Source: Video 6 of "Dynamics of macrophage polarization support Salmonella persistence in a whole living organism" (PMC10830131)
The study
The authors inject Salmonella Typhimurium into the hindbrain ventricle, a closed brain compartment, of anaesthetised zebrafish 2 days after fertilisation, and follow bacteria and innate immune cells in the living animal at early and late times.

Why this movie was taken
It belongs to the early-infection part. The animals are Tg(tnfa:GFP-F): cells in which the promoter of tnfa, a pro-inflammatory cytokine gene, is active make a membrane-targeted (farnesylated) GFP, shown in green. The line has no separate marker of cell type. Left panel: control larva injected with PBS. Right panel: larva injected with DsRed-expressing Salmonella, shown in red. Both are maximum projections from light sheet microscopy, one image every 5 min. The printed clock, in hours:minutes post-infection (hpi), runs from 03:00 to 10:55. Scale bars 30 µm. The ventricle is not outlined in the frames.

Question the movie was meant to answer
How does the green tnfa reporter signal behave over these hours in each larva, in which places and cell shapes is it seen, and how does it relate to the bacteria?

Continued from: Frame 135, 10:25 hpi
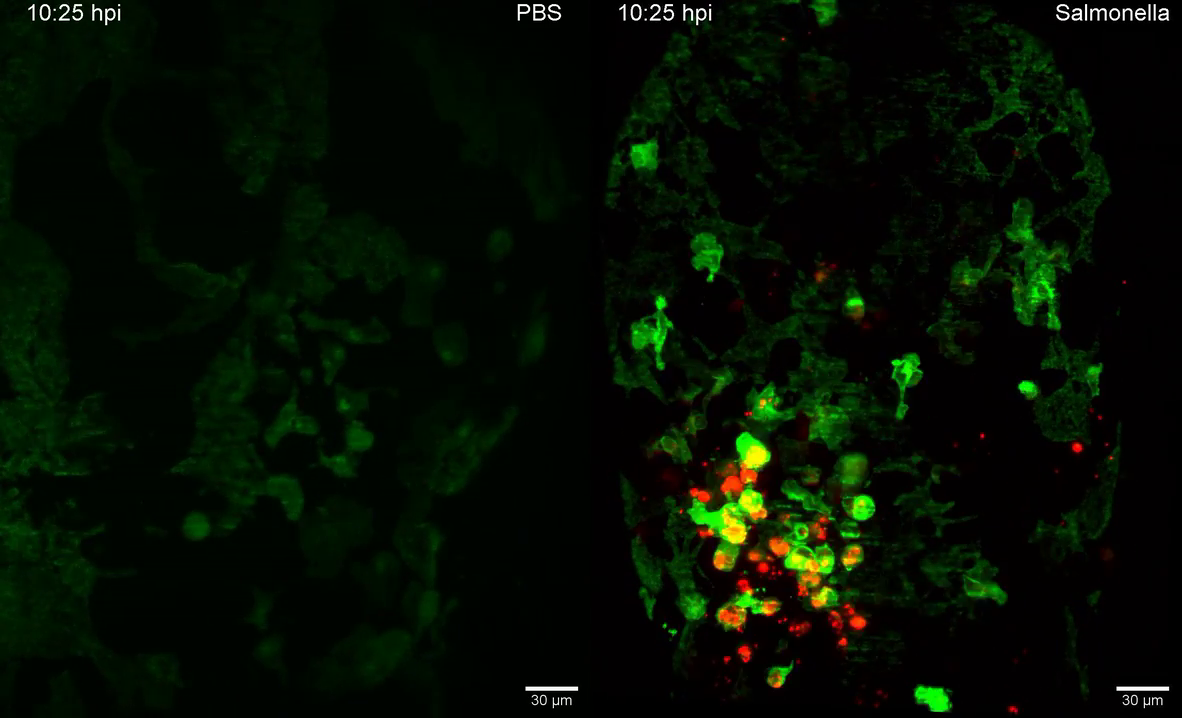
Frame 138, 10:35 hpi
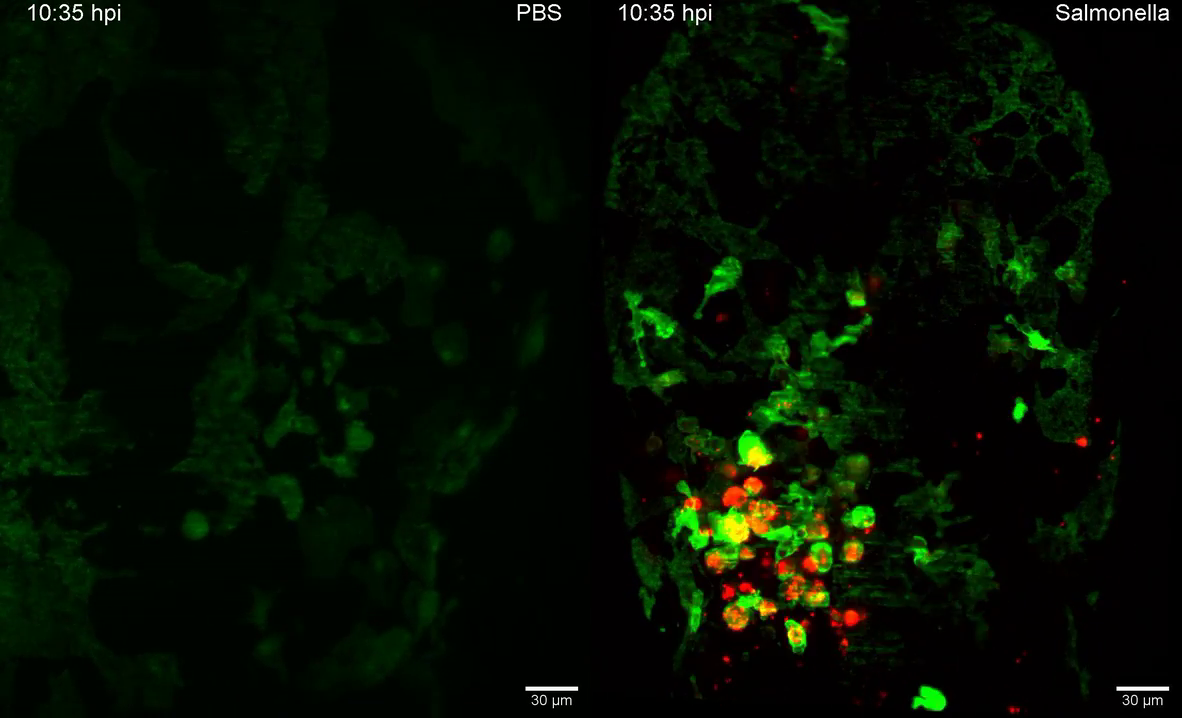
Tnfa-active phagocytes keep moving whether or not they carry bacteria. Behind the mass, a clearly rimmed cell holding DsRed moves about 25 µm toward the main group in 10 min, so an engulfed load does not immobilise it. The DsRed-poor patroller probably crawls nearly 30 µm to the isolated loaded cell by 10:30, then by 10:35 is an elongated cell past it, near the front of the mass. It carries no obvious bacteria away, another brief contact without visible transfer.

In the dense group, a rimmed cell stretches into a chain of small rings by 10:30 and bridges toward the infected flank by 10:35; the rings could be vacuoles or membrane folds. At that flank, an elongated DsRed body gives way to separate round bodies with little rim, probably packed reporter-low phagocytes. Reporter still does not track bacterial load.

The gathering I described at one lateral edge largely disperses by 10:35. The PBS larva is unchanged.

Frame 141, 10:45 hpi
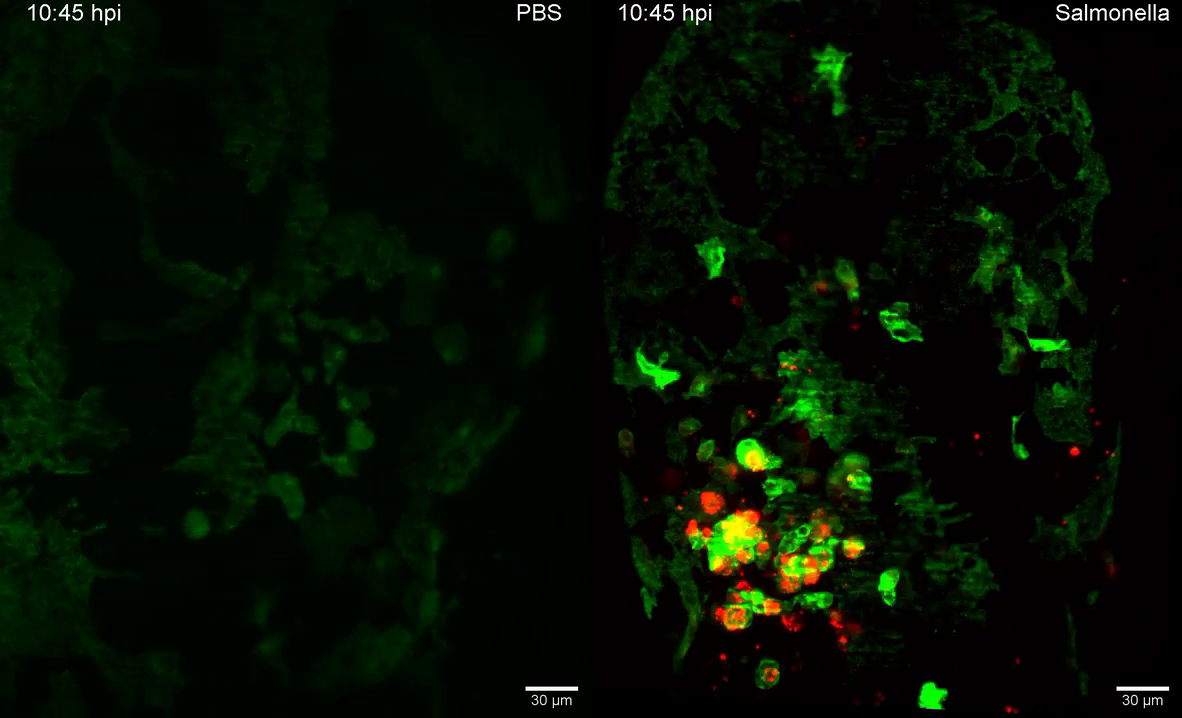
The tnfa-active phagocytes at the infected flank draw together again. A ragged, brighter cell presses onto the loaded ones by 10:40, and by 10:45 they form one compact cluster in which GFP and DsRed overlap strongly, through packing and projection rather than a sudden gain in reporter. Neighbours in the dense group also tighten into a knot of rimmed bodies.

Others leave. The rimmed, loaded cell behind the mass reverses, crawling about 25 µm back out, so its earlier approach was not steady recruitment. The rimmed cell across the group returns roughly 20 µm to the dim round body it had separated from.

A thin, DsRed-poor cell beside the mass probably rounds up and moves about 25 µm toward the bacteria, while another enters from the front. The isolated loaded cell, long round, becomes dimmer and elongated by 10:45 with DsRed specks nearby; it may be spreading or deteriorating. The PBS larva is unchanged.

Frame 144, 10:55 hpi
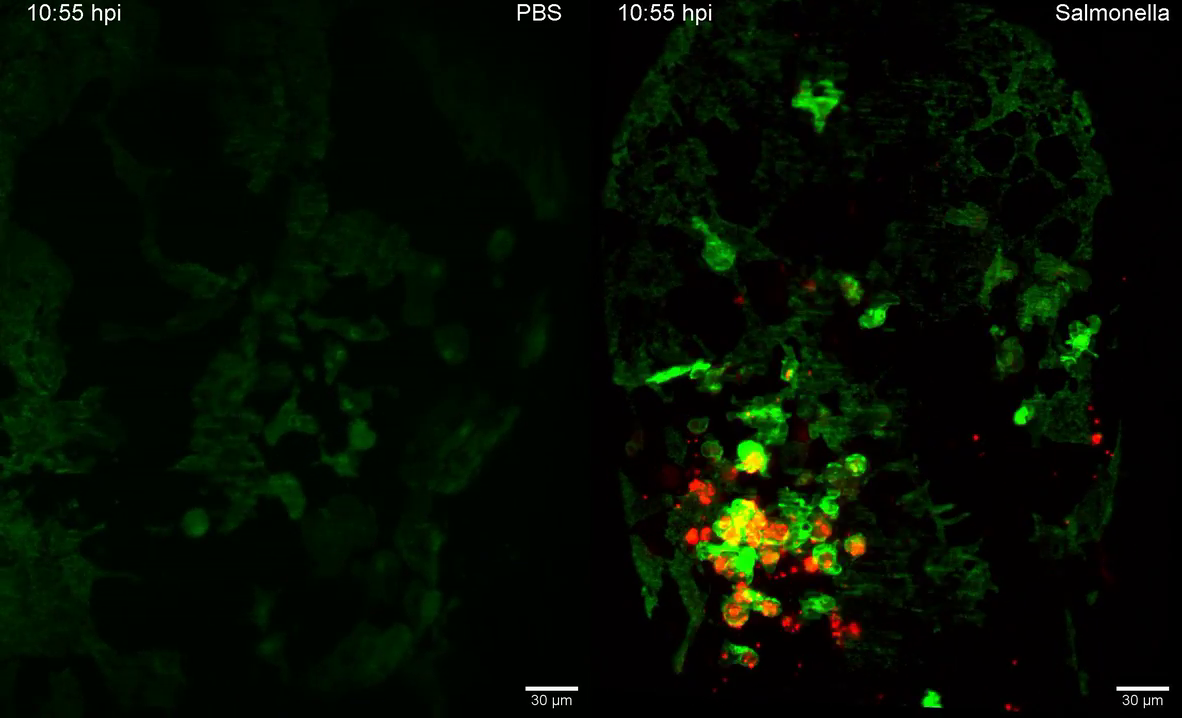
The tnfa-active phagocytes end the movie still exchanging contacts around persistent bacteria. The tight cluster at the infected flank partly splits by 10:50, and by 10:55 a bright, DsRed-poor cell is spread along its edge, so that overlap was largely packing. The thin cell that had rounded up beside the mass crawls about 40 µm along it by 10:50 and has probably joined the dense group by 10:55, unusually fast if it is one cell. Behind the mass, the loaded cell turns back toward it by nearly 20 µm.

The isolated loaded cell keeps GFP and DsRed after its elongation, favouring spreading over deterioration, and a DsRed-poor patroller returns to within about 20 µm.

Over these eight hours, infection but not PBS produced bright, mobile, macrophage-like reporter cells, both loaded and DsRed-poor. Activation therefore probably involves bacterial products or cytokines as well as uptake. The bacteria were not cleared: the brightly DsRed-labelled area in the mass grew by about half, through growth, packing or brighter labelling, and many clumps still lack rims. In the PBS larva, the angular cells faded by about 40%, with no new bright, mobile population.

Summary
Salmonella in the hindbrain ventricle is sensed by host cells, probably through receptors for flagellin and lipoproteins that activate NF-κB, and this switches on tnfa. Farnesylated GFP reports that activation late and persists afterwards.

At 03:00, the infected larva held clumped bacteria, a few small reporter-positive cells among them, and dim, flat cells like those in the PBS larva. From 04:00 to 05:00, rounded, motile cells brightened and enclosed DsRed. A few DsRed-poor reporter-positive cells were already crawling far from the bacteria by about 03:40–04:35, and brighter ones were frequent at both lateral edges after 05:25, often too abruptly for new GFP synthesis, so migration is likelier.

Brightly reporter-positive area over the bacterial mass rose about 15-fold, mostly before 06:20, then climbed slowly. Cells crawled at roughly 2–4 µm/min, touched, clustered and separated until 10:55. One loaded cell, solitary from 03:45, moved in stages to the mass, rested against a neighbour from about 09:15 to 09:55 and left still carrying DsRed. Another, bright and DsRed-poor, stayed within about 15 µm at the hind edge from 05:20. Bacteria were not cleared: bright DsRed area in the mass grew by about half, mainly after 07:00.

In the PBS larva, angular cells faded by about 40% but the flat sheet by only 10%, so bleaching alone may not explain it; promoter activity may be subsiding. One elongated cell rounded up within the first hour without gaining total signal.

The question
Reporter rises strongly in the infected larva, while the PBS larva keeps weak, fading signal in mostly stationary angular, flat or elongated cells (03:00 versus 06:50–10:55). In infection, the brightest signal is in rounded, ragged, branched or elongated motile cells, both within the bacterial mass and at distant edges. In the study's companion movie with marked macrophages, nearly all bright tnfa signal lies on or beside mfap4-positive cells, so most bright cells here are probably macrophages. Flat, lacy cells stay equally dim throughout and occur in both larvae.

Many bright cells overlap or enclose DsRed, but others carry little, and some DsRed clumps lack rims (08:35, 09:55, 10:55). Infection therefore promotes activation without strict correspondence to load.

The movie answers clearly for these two larvae, but only partly for cell identity, true internalisation and generality. No new uptake by an already activated cell is secure; the best candidate (09:40–09:55) may be a cell returning to bacteria it already overlapped.

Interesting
1. DsRed clumps with little reporter moved, and some reversed direction (06:50–07:25, 09:00–09:40). Reporter-low phagocytes may carry bacteria: neutrophils, which are abundant around bacteria in a companion movie, or macrophages in which tnfa is off or not yet reported. Moderate confidence in carriage, low in identity. Test with mpeg1 and mpx reporters and a membrane marker.

2. DsRed-poor cells crawled while already bright, some toward the mass (10:00–10:10) and some out of view (08:35–08:45). Macrophages already expressing tnfa also arrive at fin wounds (PMC4521581). Cytokines or soluble bacterial products could prime them before contact, although earlier uptake and digestion could too. High confidence in movement, low in cause. Photoconvert cells to trace their history, and compare live with killed bacteria and blocked TNF or IL-1 signalling.

3. Flat patches at 03:00 in the infected larva become a lacy sheet with rounded gaps, prominent by 05:00, without brightening. Similar sheets and gaps occur with PBS, so this is probably not a tnfa response. Epithelium could be remodelling, or these could be autofluorescent xanthophores spreading around other cells. Moderate confidence that infection does not drive the signal, low in identity. Test in reporter-negative siblings, with epithelial and pigment-cell markers in single planes.

